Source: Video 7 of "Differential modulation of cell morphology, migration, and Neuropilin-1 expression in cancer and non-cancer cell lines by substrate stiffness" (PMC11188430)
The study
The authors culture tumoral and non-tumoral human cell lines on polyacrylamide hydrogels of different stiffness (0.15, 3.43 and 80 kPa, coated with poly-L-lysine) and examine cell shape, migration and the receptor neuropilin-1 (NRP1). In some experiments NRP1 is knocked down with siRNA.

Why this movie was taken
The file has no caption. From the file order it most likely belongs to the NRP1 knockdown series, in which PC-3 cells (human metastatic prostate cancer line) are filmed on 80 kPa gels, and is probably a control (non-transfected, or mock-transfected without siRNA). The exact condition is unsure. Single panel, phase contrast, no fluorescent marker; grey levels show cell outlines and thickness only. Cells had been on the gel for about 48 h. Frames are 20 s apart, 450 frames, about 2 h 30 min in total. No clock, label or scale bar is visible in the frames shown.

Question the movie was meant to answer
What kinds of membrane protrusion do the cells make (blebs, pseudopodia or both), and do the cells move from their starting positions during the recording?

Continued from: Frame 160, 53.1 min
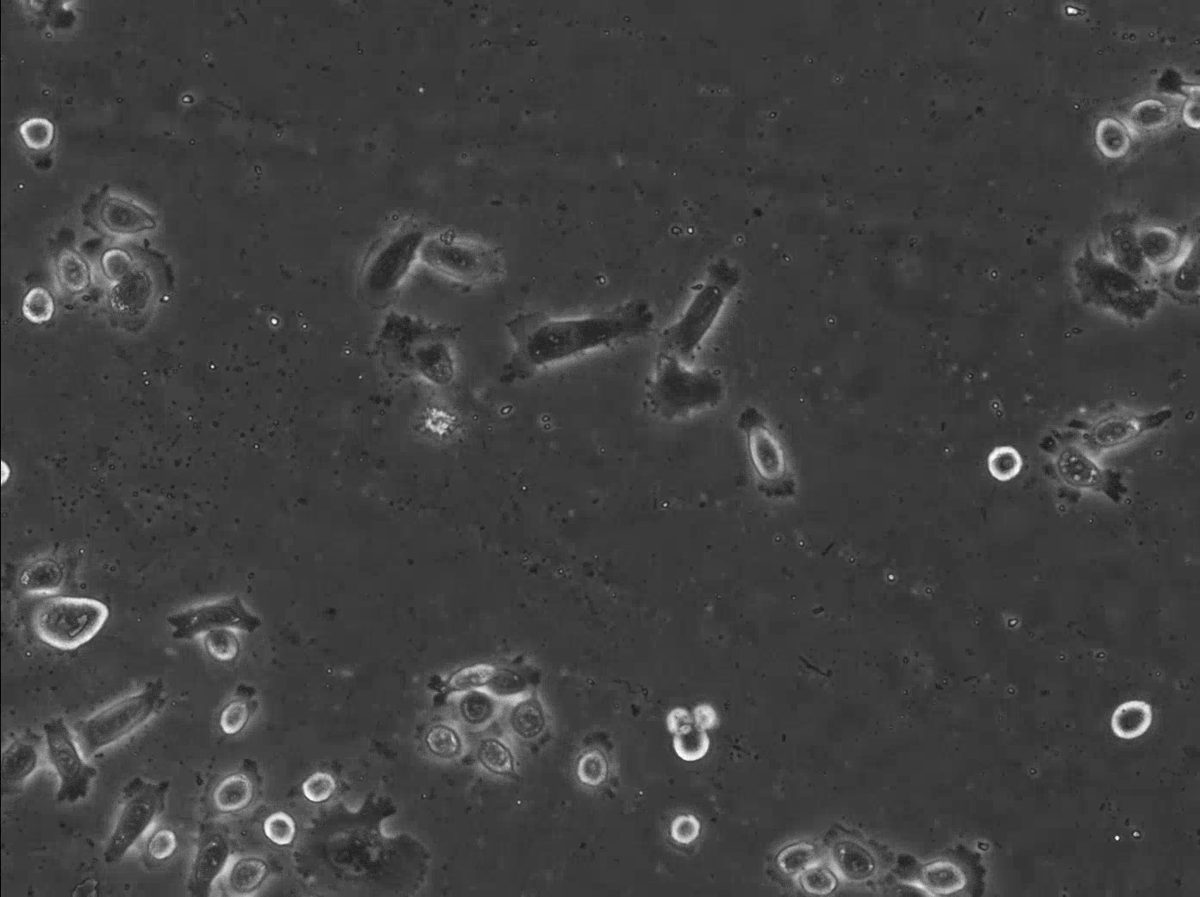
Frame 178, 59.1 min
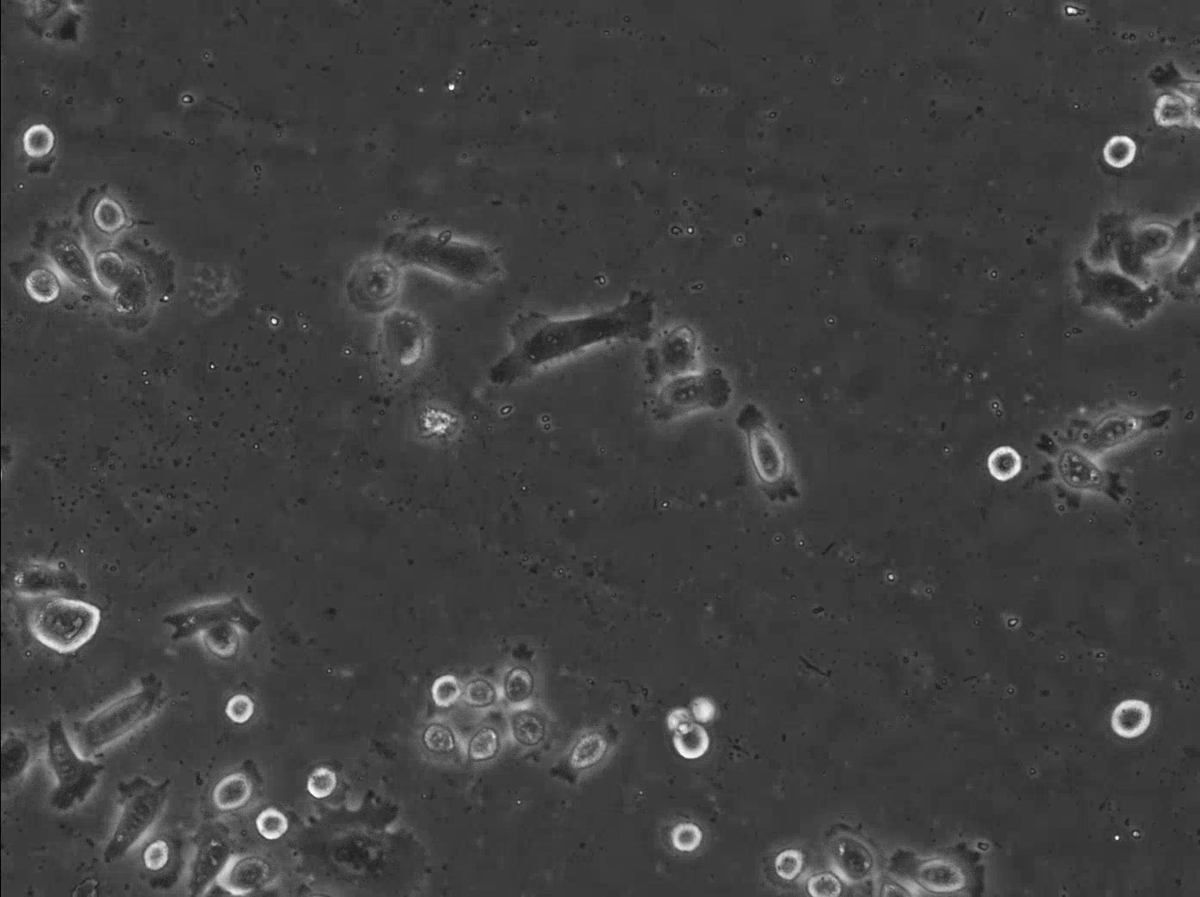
Tension release dominates again, but this time it is redistributing cells within their groups. In the central chain, the neighbour that had just elongated, now third along the chain because the fan-bearing cell has slid below it, keeps its upper end until about 56 min, then recoils and rounds against that lower neighbour by 58, probably as myosin pulls on failing adhesions. The chain's long cell instead extends its far end and hardly shifts its body.

Above the chain, one of the paired cells rounds while its partner flattens and spreads a sheet; the ragged cell beneath loses its skirt. In the upper-right group, a round cell becomes spherical as its neighbour draws away, opening a gap.

In the lower central cluster, the upper left cell contracts into a bright ball by 58 min, while a formerly rounded cell just outside elongates from 57 min and plants a new foot away from its old fan. Rounding there is therefore reversible, and polarity can reorient.

The daughters stay round; a small extra lobe between them could be a post-mitotic bleb, but no cycles are resolved.

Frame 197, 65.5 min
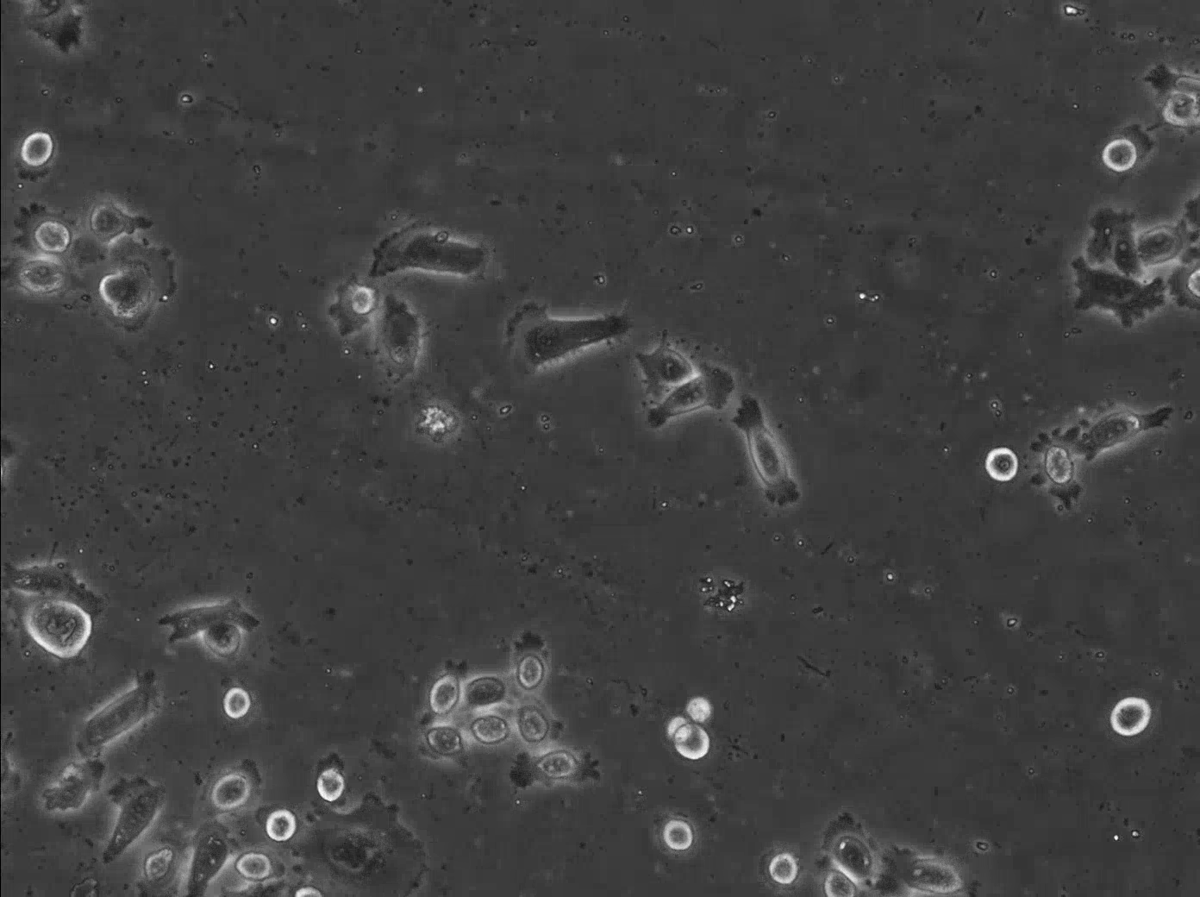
The cells keep exchanging one adhesion for another, and released tension now undoes earlier advances. The outer cell of the lower central cluster drops its outer foot between 61.1 and 62.1 min, rounds nearer its neighbours, then spreads two opposing fans by 65.5. Its earlier outward step was therefore not sustained, probably because myosin pulled it toward the surviving inner attachment. The central chain's long cell loses its lower tail mainly between 62.1 and 63.5 min but keeps a fan beside it.

In the left cluster, the elongated cell recoils and rounds in that same minute, while its formerly round neighbour flattens. At lower left, a spread cell collapses within one 20 s frame just after 61 min into a crumpled body with a bright bulge that slowly subsides, more like a retraction fold than a cycling bleb. Isolated round cells at upper right and lower left send out dark sheets, again favouring actin-driven pseudopodia. I resolve no bleb cycles.

A granular cluster crosses much of the field and progressively slows. It is probably a floating dead-cell remnant settling onto the gel, so its travel is passive drift, not migration.

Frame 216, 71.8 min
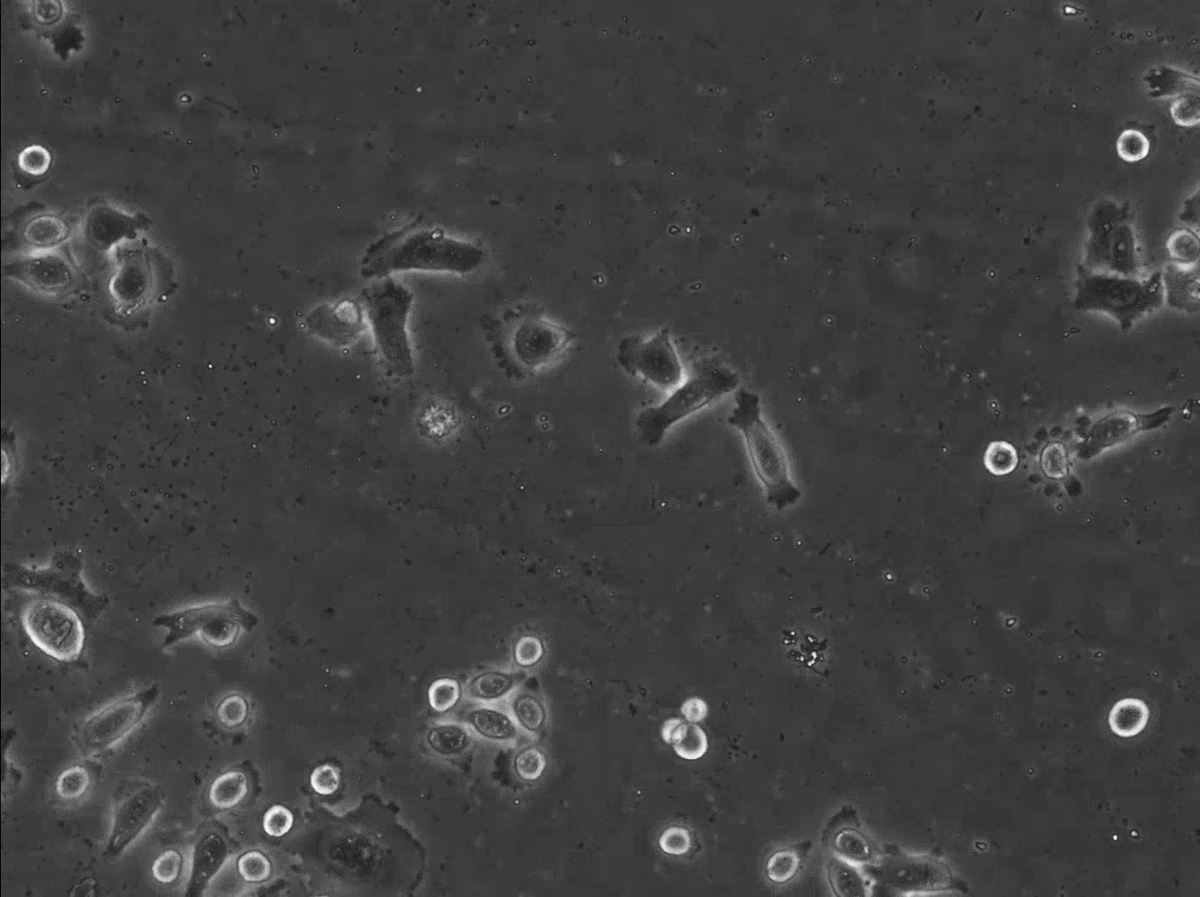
Rounding at the edge of the lower central cluster now separates cells from neighbours that hold together in its core. Its upper-left cell contracts into a bright ball between 67.5 and 68.8 min. The outer lower cell gradually gives up its outer fan, loses the last thin tip between 70.5 and 70.8, and rounds beside the inner fan it still holds, probably as adhesions yield to myosin tension on one side only. The top cell rounds more gradually, but its body shifts outward into the fan it had anchored, a short pseudopodial step.

The leftmost cell of the central chain pulls in its long end from about 68 min and draws its body toward its surviving opposite fan, again rear retraction toward an anchored front. Its two neighbours flatten and extend outward. In the left cluster and the pair above the chain, round cells spread, offsetting the losses, while one cell in the upper-right group rounds by 70.8.

The daughters stay round, and I resolve no bleb cycles. The granular cluster nearly stops after 69 min, supporting settling.

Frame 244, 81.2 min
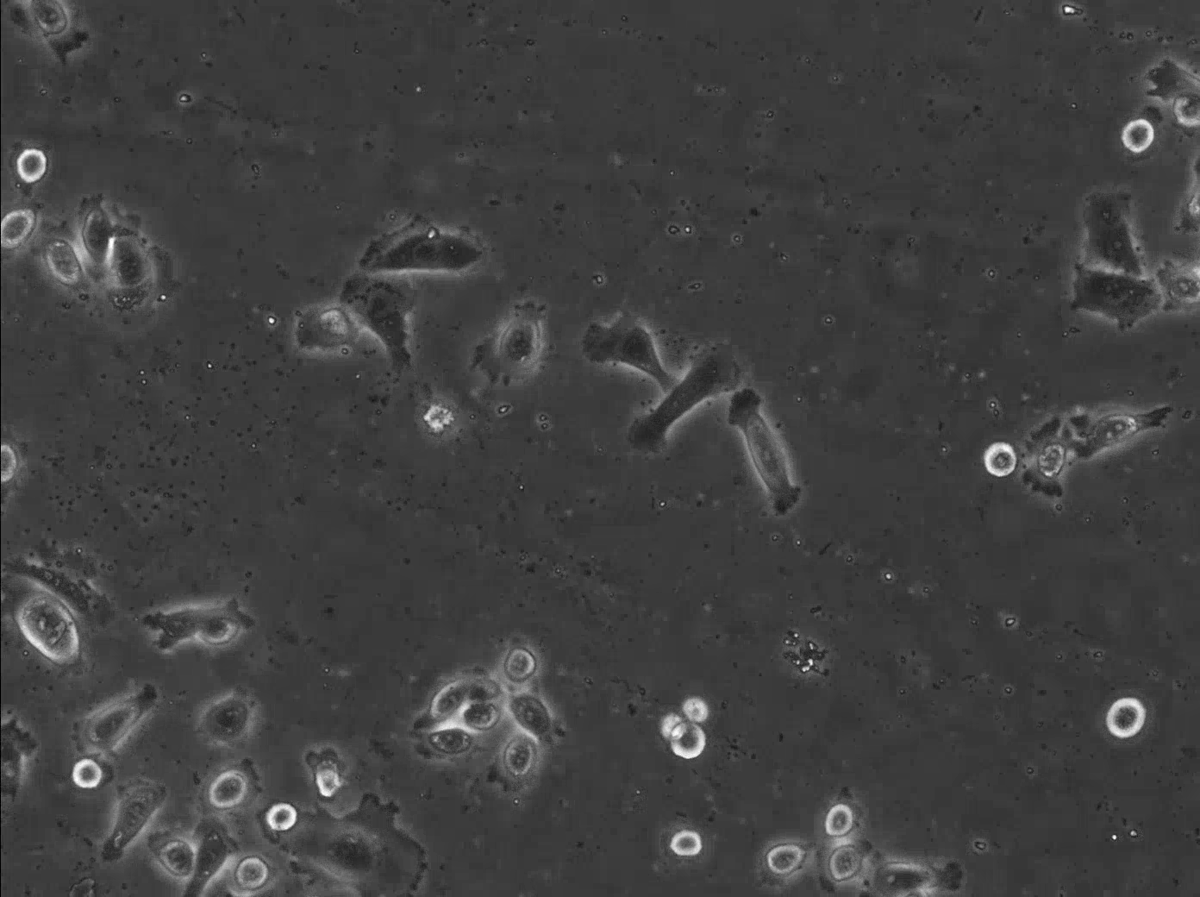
The lower central cluster is tightening as its cells respread against one another. Its bright upper-left ball lengthens and flattens into the core from about 74 min, and by 81 min the gap has closed, with neighbouring outlines pressed together or overlapping. Actin-driven spreading plus new cell–cell adhesion probably explains this, reversing the separation seen earlier; its top cell also flattens.

In the central chain, the third cell advances a broad fan outward over several minutes and its body follows, while a thin tail still links it to its lower neighbour: a slow pseudopodial step with the rear not yet released. The ragged cell beside the chain loses its pointed end by 73.5 min and later extends a new sheet, so it reorients with little travel.

Release continues elsewhere. Two cells of the left cluster retract and part by about 75 min, and two lower-right cells round up by 78 min. The small lobed cell at the right merges its dark lobes into sheets, favouring pseudopodia over blebs. The daughters remain round.

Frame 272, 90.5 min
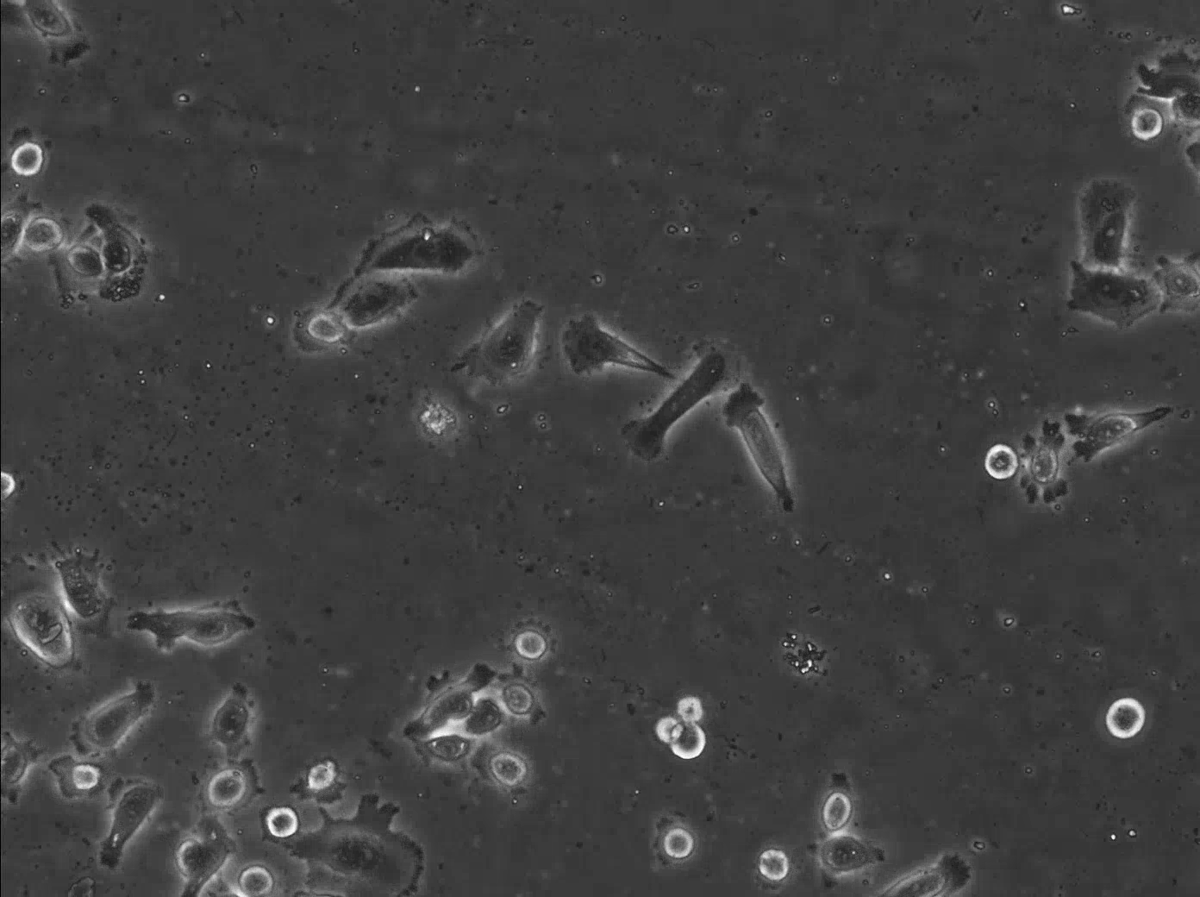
The lower central cluster loosens again as some cells exchange cell–cell contacts for substrate adhesion, so the tightening I described was temporary. Its top cell spreads a dark, scalloped fan away from its neighbours from about 84 min, stays tethered until about 86, then separates by 87.5 and rounds just behind the fan. Actin-driven protrusion probably anchors the front while myosin tension breaks the rear contact: a short pseudopodial step that stalls as the fan shrinks. The lower outer cell also detaches and rounds by 86, but without a clear leading sheet, while the core extends ragged lobes into free space.

In the central chain, the third cell's fan and body keep advancing slowly as its tail thins without releasing. The right member of the pair above drops its lower process between about 84 and 85 min, then respreads along another axis while its partner rounds.

Several bright cells at lower left and below the daughters grow dark skirts. The small lobed cell at the right separates its sheets again, showing unstable pseudopodia rather than resolved bleb cycles. The daughters stay round.

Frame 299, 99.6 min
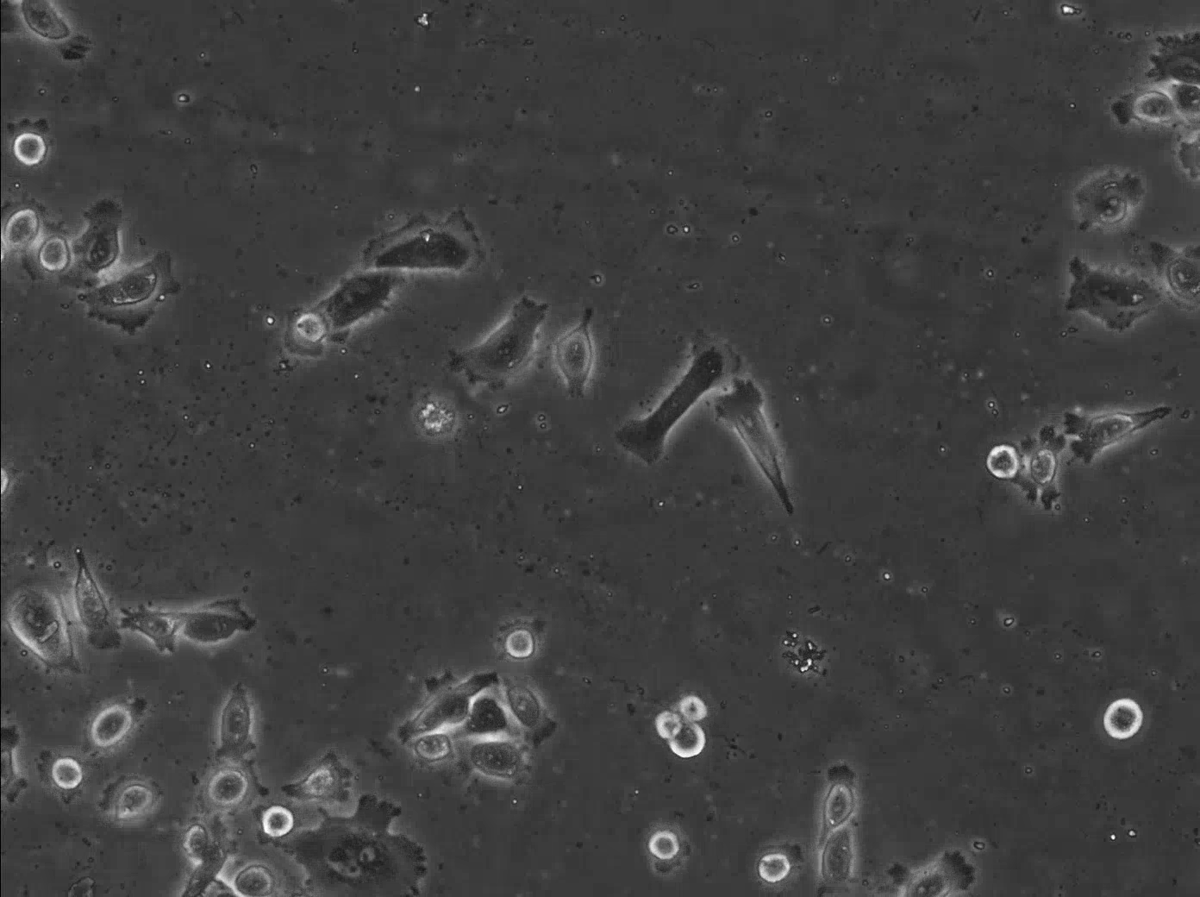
The central chain's third cell completes its pseudopodial step, then loses the polarity that drove it. Its tail breaks free of the lower neighbour between 90.5 and 92.2 min; the body recoils toward the fan and is round by 94.9, probably because myosin tension overcame the rear adhesion. The fan shrinks too, and by 99.6 the cell tapers along a new, steeper axis, having moved only slightly in these minutes.

In the left cluster, a bright gap opens by 93.5 min and one cell then spreads outward, its body following its sheet: modest, actin-driven movement away from the group. In the upper-right group, the tall spread cell instead drops its lower contact between 94.9 and 96.5 and contracts without advancing.

The lower central cluster gathers again as its outer lower cell respreads beside the core, so rounding there remains reversible. At lower left, the cell that drew up against the ragged one at about 42 min now lies end to end with it as two clear bodies; these are two overlapping cells sliding apart, not a division. The daughters stay round, and I resolve no bleb cycles.

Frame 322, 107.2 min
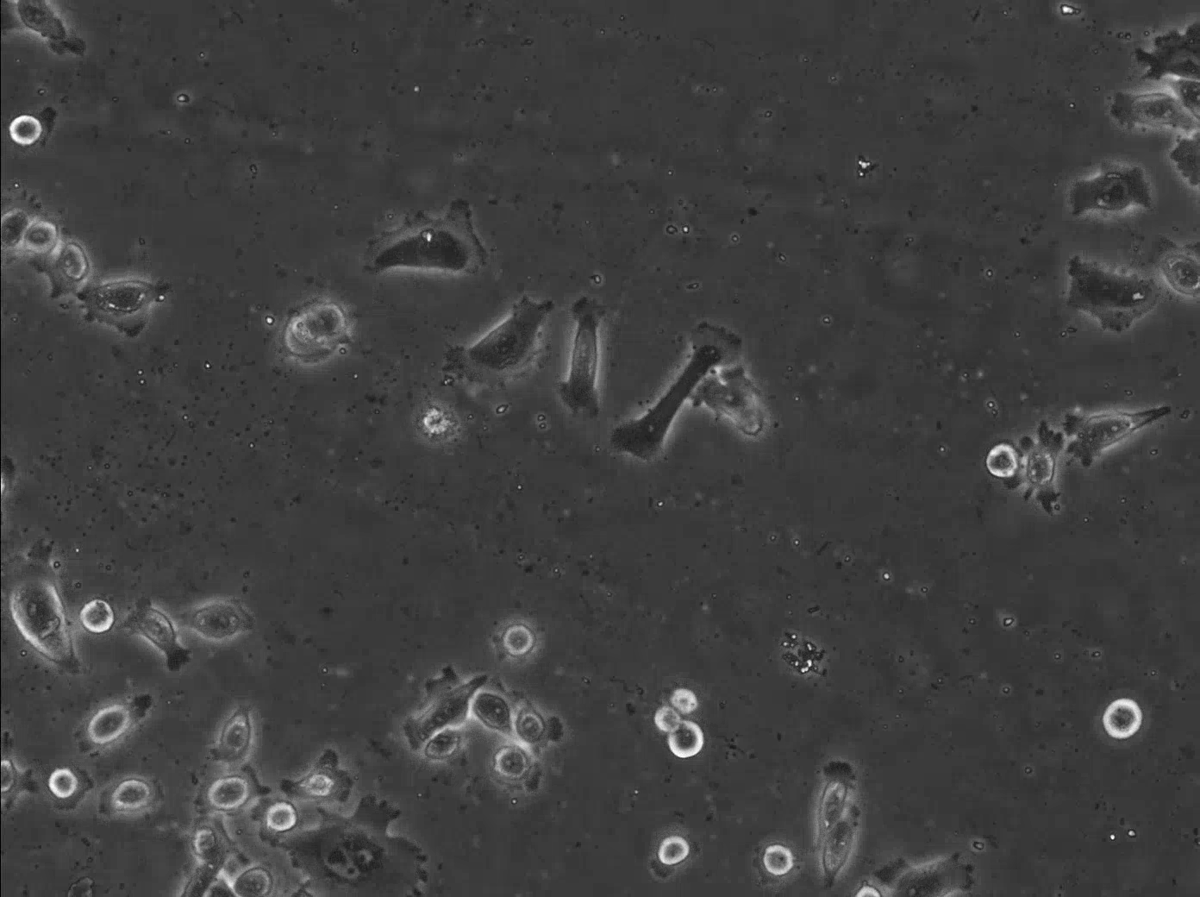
Failing adhesions again override spreading, and contracting cells end up piled against their neighbours. Above the chain, the flat cell between the crescent-shaped cell and its round partner shortens slowly to 104.6 min, then collapses onto that partner by 107.2, probably as myosin tension tears off its far adhesions; the two bodies can no longer be told apart. The chain's right-end cell recoils its long tail mainly between 104.6 and 107.2 and becomes a crumpled body at its anchored fan. These lumps follow retraction, so membrane folds are likelier than blebs, though brief blebs could be missed.

In the left cluster, the tall tapered cell rounds between 100.9 and 102.2 min without advancing, while its neighbours draw apart. The lower central cluster loosens as its outer cells contract.

Pseudopodia still form: the chain's newly steep cell lengthens with dark fans at both ends, a bipolar pull that probably limits travel, and one upper-right cell flattens. The daughters stay round.

